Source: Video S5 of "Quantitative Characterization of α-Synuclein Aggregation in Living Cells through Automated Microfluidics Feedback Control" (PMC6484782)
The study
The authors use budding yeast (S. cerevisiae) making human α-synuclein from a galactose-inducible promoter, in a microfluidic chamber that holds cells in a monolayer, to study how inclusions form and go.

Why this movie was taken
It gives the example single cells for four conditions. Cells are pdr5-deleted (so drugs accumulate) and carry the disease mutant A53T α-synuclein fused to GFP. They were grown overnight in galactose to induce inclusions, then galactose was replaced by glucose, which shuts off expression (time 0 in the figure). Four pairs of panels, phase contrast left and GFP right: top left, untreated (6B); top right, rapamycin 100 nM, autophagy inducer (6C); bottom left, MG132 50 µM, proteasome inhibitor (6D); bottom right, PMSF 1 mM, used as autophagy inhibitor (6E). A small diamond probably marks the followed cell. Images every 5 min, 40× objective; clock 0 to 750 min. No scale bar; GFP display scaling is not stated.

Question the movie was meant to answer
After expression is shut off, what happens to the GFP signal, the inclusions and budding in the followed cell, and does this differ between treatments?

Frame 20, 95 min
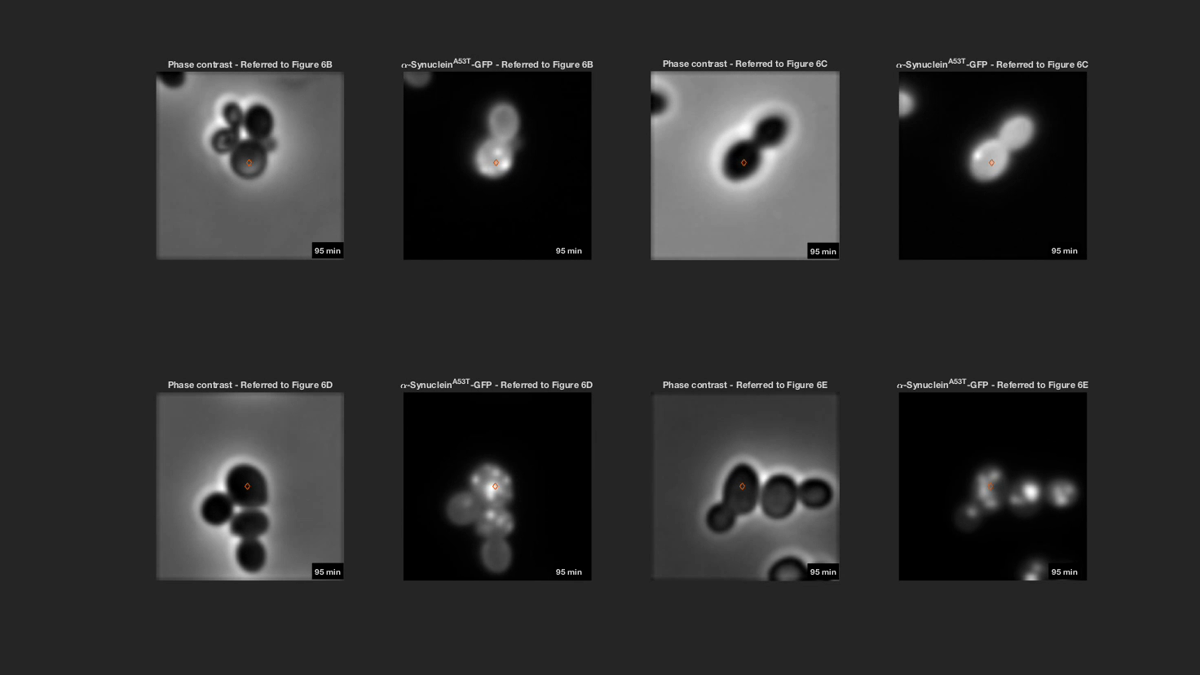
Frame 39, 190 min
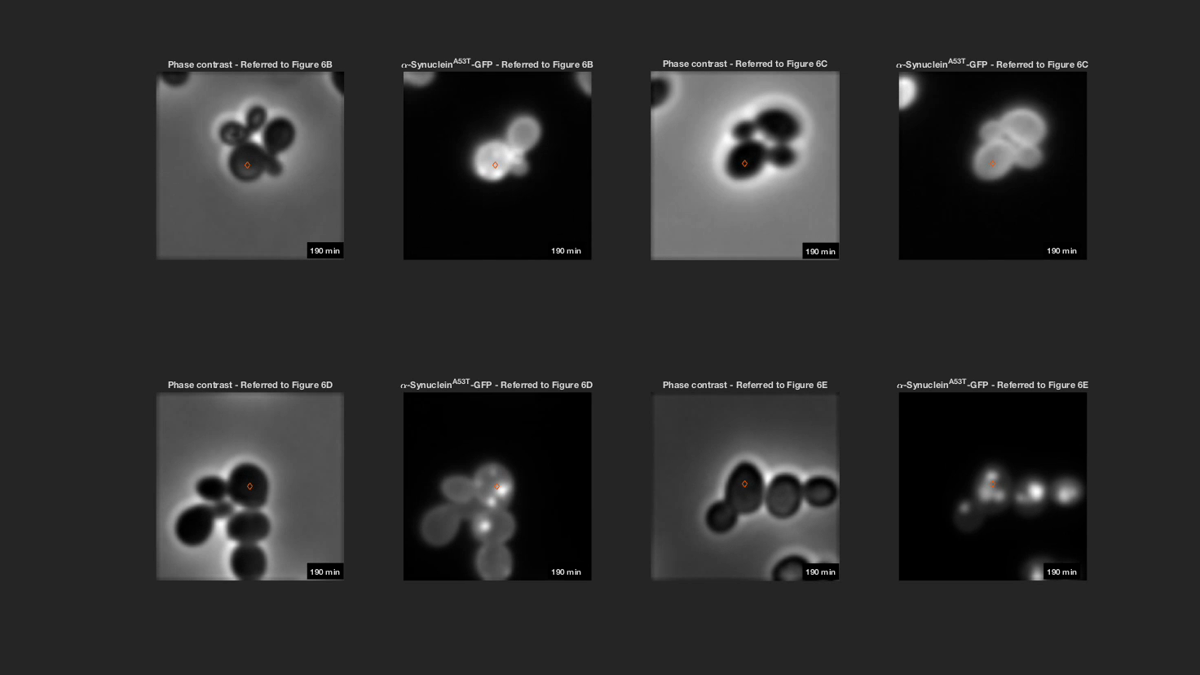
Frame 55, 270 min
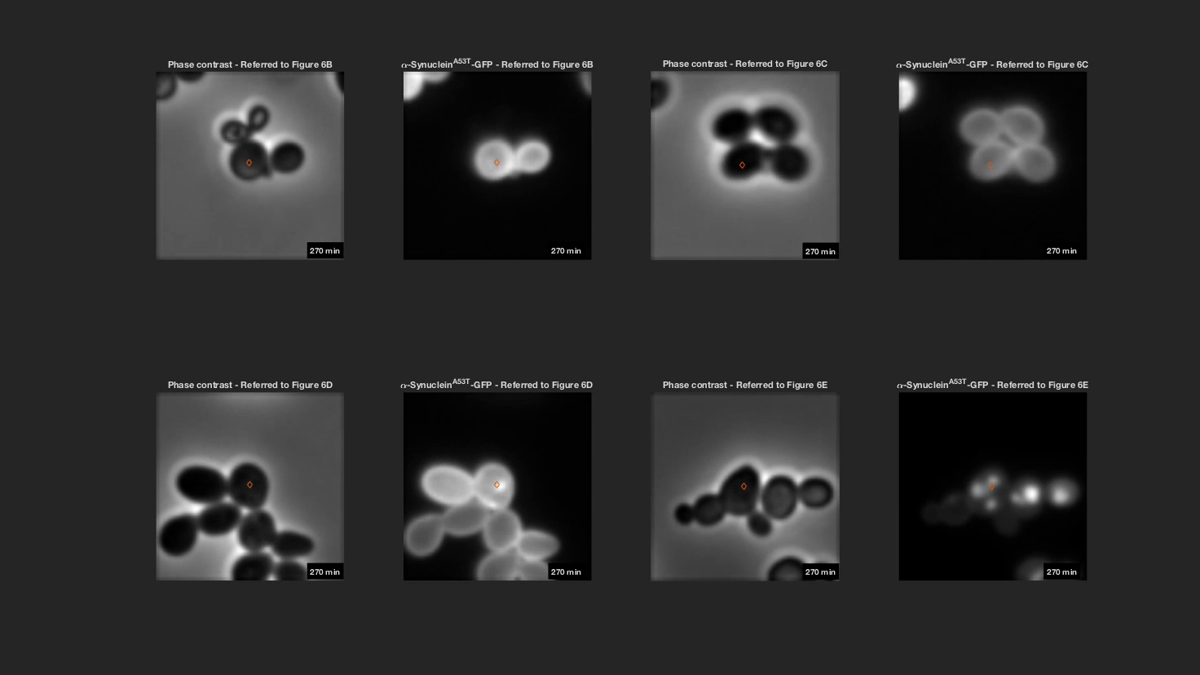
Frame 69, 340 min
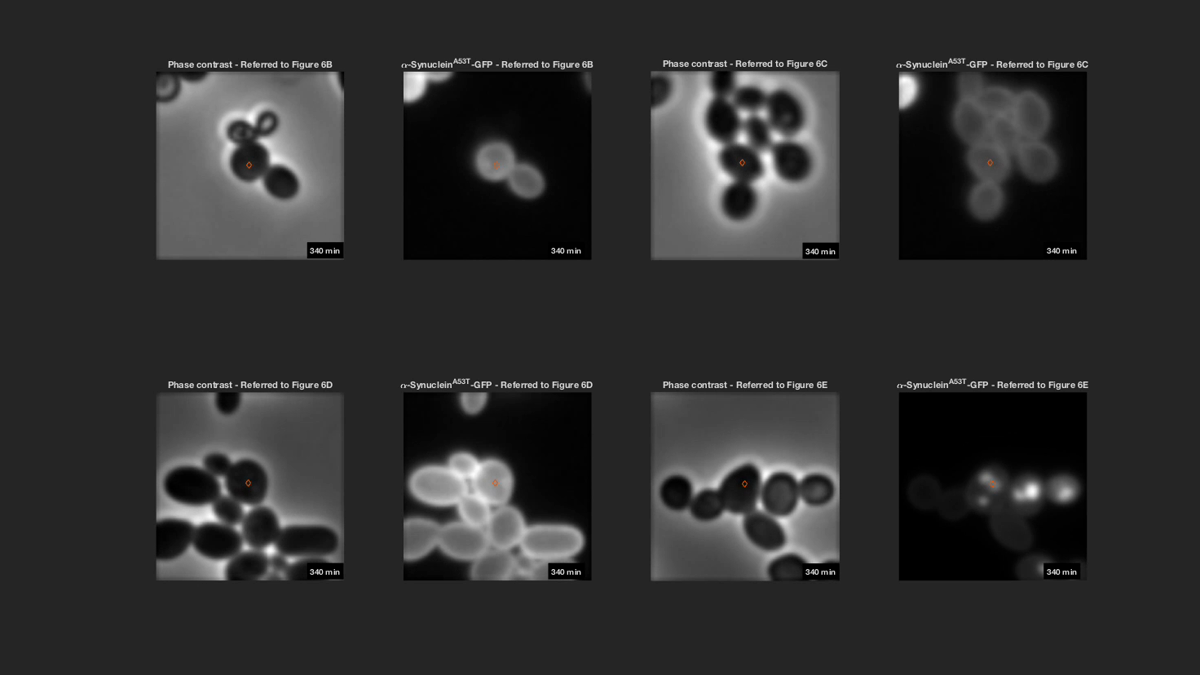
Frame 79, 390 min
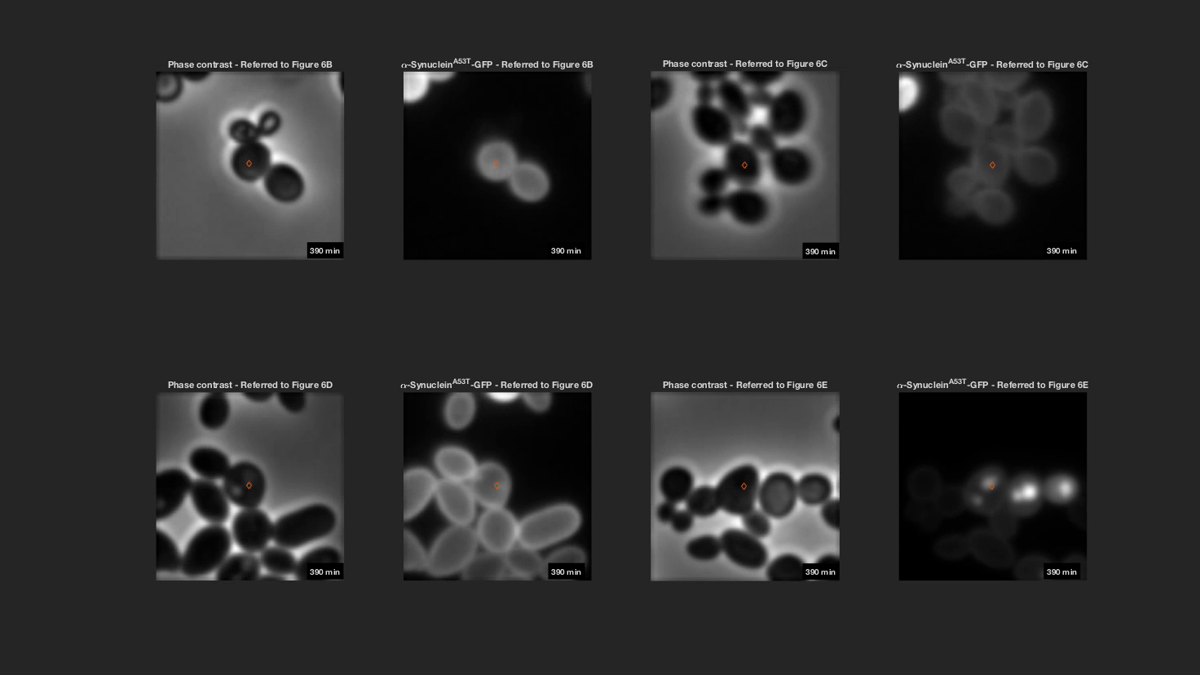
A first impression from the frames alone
Several foci in one mother vanish almost together, as if dissolving below a threshold. Seen: the untreated mother has sharp foci at 190 min and a nearly uniform signal by 210 min. The PMSF cell instead loses foci one by one, with a merger, over 100 min or more. Inference: one-by-one loss suits separate capture and digestion, whereas joint loss into an even pool suits reversible assemblies that dissolve once the free protein is diluted below a saturation level. The mother had recently begun a new bud (about 170-180 min), so dilution into a bud, or a cell-cycle-linked change in membrane traffic, could be the trigger. A focal shift is the main alternative.

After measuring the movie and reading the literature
Last protein clumps fade together in one cell
In one untreated yeast cell the last two of three main α-synuclein spots fade together over about 20 minutes while a bud is growing. A third spot had already faded, the paper itself marks this moment and proposes passive dissolution, and the cause was not tested here.

When yeast stop making α-synuclein, their bright inclusions go. The first reader saw several foci in the untreated mother vanish together at 190-215 min and inferred dissolution below a saturation level, unlike one-by-one loss under PMSF.

The tests that inference needs could not be run: mass balance on raw z-stacks, absolute concentration at loss in many cells, and autophagy mutants. Crude substitutes gave no support. The mother's rescaled diffuse signal fell, not rose, across the event, and the four example cells show no shared relative level at loss. Mechanism is therefore untested.

What is seen is a loss in focus. Sharpness measures stay flat and foci do not return in sampled frames to about 440 min. But 'together' is half right, in one cell. The central one of three main foci had largely faded before the window. The last two, of similar contrast, dropped into the rim texture between 190 and 205-210 min. Spot contrast falls steadily from 130 to 210 min, more than half of it before 190. Frame-by-frame display rescaling hides the real fall in signal.

The contrast between treatments does not hold up. In the PMSF cell one focus wanes early, then two fade in parallel at 460-490 min, with a weak spot to about 540. Of five followed cells, two end with a near-joint fade of two foci, two end with a single focus (rapamycin; Video S4), and MG132 is ambiguous. Joint or serial may simply reflect how many similar foci remain.

Video S4 gives the only absolute scale. There, one cell crosses the paper's 7.4-unit threshold at about 1720 min with three foci and keeps the last until about 1980 min, near 1.9 units. That is against a simple switch at the formation threshold. I favour gradual shrinkage of exchanging assemblies during dilution, helped by published FRAP of WT inclusions, but digestion focus by focus is not excluded, and two equal spots sinking below visibility need no special mechanism.

The source paper covers most of this: it marks this cell's loss at about 200 min in a budded phase, correlates clearance with first budding in 111 cells, and states that inclusions should passively dissolve. What is left is the order of loss within a cell and, from one cell, survival below the threshold. Both need many cells and z-stacks.

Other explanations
1. Autophagic or vacuolar digestion of individual foci (about 25%). For: PMSF delays and rapamycin speeds clearance (paper); serial loss in S4, 1 of 1 cell. Against: the paper attributes the later decay to 38% dilution per cycle. Not excluded; untested here.
2. Detection effect (about 15%): two foci of similar contrast (0.24/0.21 at 190 min) fade smoothly into a floor of 0.10-0.19, so synchrony carries no mechanism. Can coexist with either mechanism.
3. Cell-cycle-linked membrane traffic or vesicle cluster dispersal (about 7%). For: the bud emerged 20-35 min earlier. Against: no marker, and budded phases are most of the time.
4. Focal shift (about 2%). Against: flat sharpness, no return of foci.
5. Transfer of foci to the bud (about 1%): no discrete bright focus in the bud at 195-215 min.

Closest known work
PMC6484782 (source, opened) is nearest: same cell, same loss time, same passive-dissolution proposal. Left as new: only the within-cell order of loss.
PMC4014446 (Tenreiro 2014, opened): yeast WT and S129A α-synuclein-GFP after galactose-to-glucose shut-off; WT inclusions mostly clear in 6 h, the remaining ones are larger, FRAP shows exchange. Same assay; population snapshots, no per-focus clearance time course, not A53T.
PMC4496687 (review, passages opened): GAL1 repression, clearance mainly vacuolar, with MG132 and PMSF; no single-focus kinetics.
Other hits were seen as abstracts only.

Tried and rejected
Automatic circle fit shrank to inner rings, so a fixed radius (21 px) was used in 6B; the outline therefore cannot report volume. Absolute grey levels rejected because of rescaling. Mass balance uninformative (8-bit, compressed, no z-stack, growing bud). Common relative level at loss not supported. DoG contrast after about 440 min rejected (inpainted diamond, dim cell). A check returned nothing and was rerun as a check. My earlier statement that the MG132 cell loses its largest focus last is withdrawn: small foci go first, but two larger ones remain to about 275 min and their order was not measured. mmc2-mmc4 not opened; as described they have no shut-off phase in a followed cell.

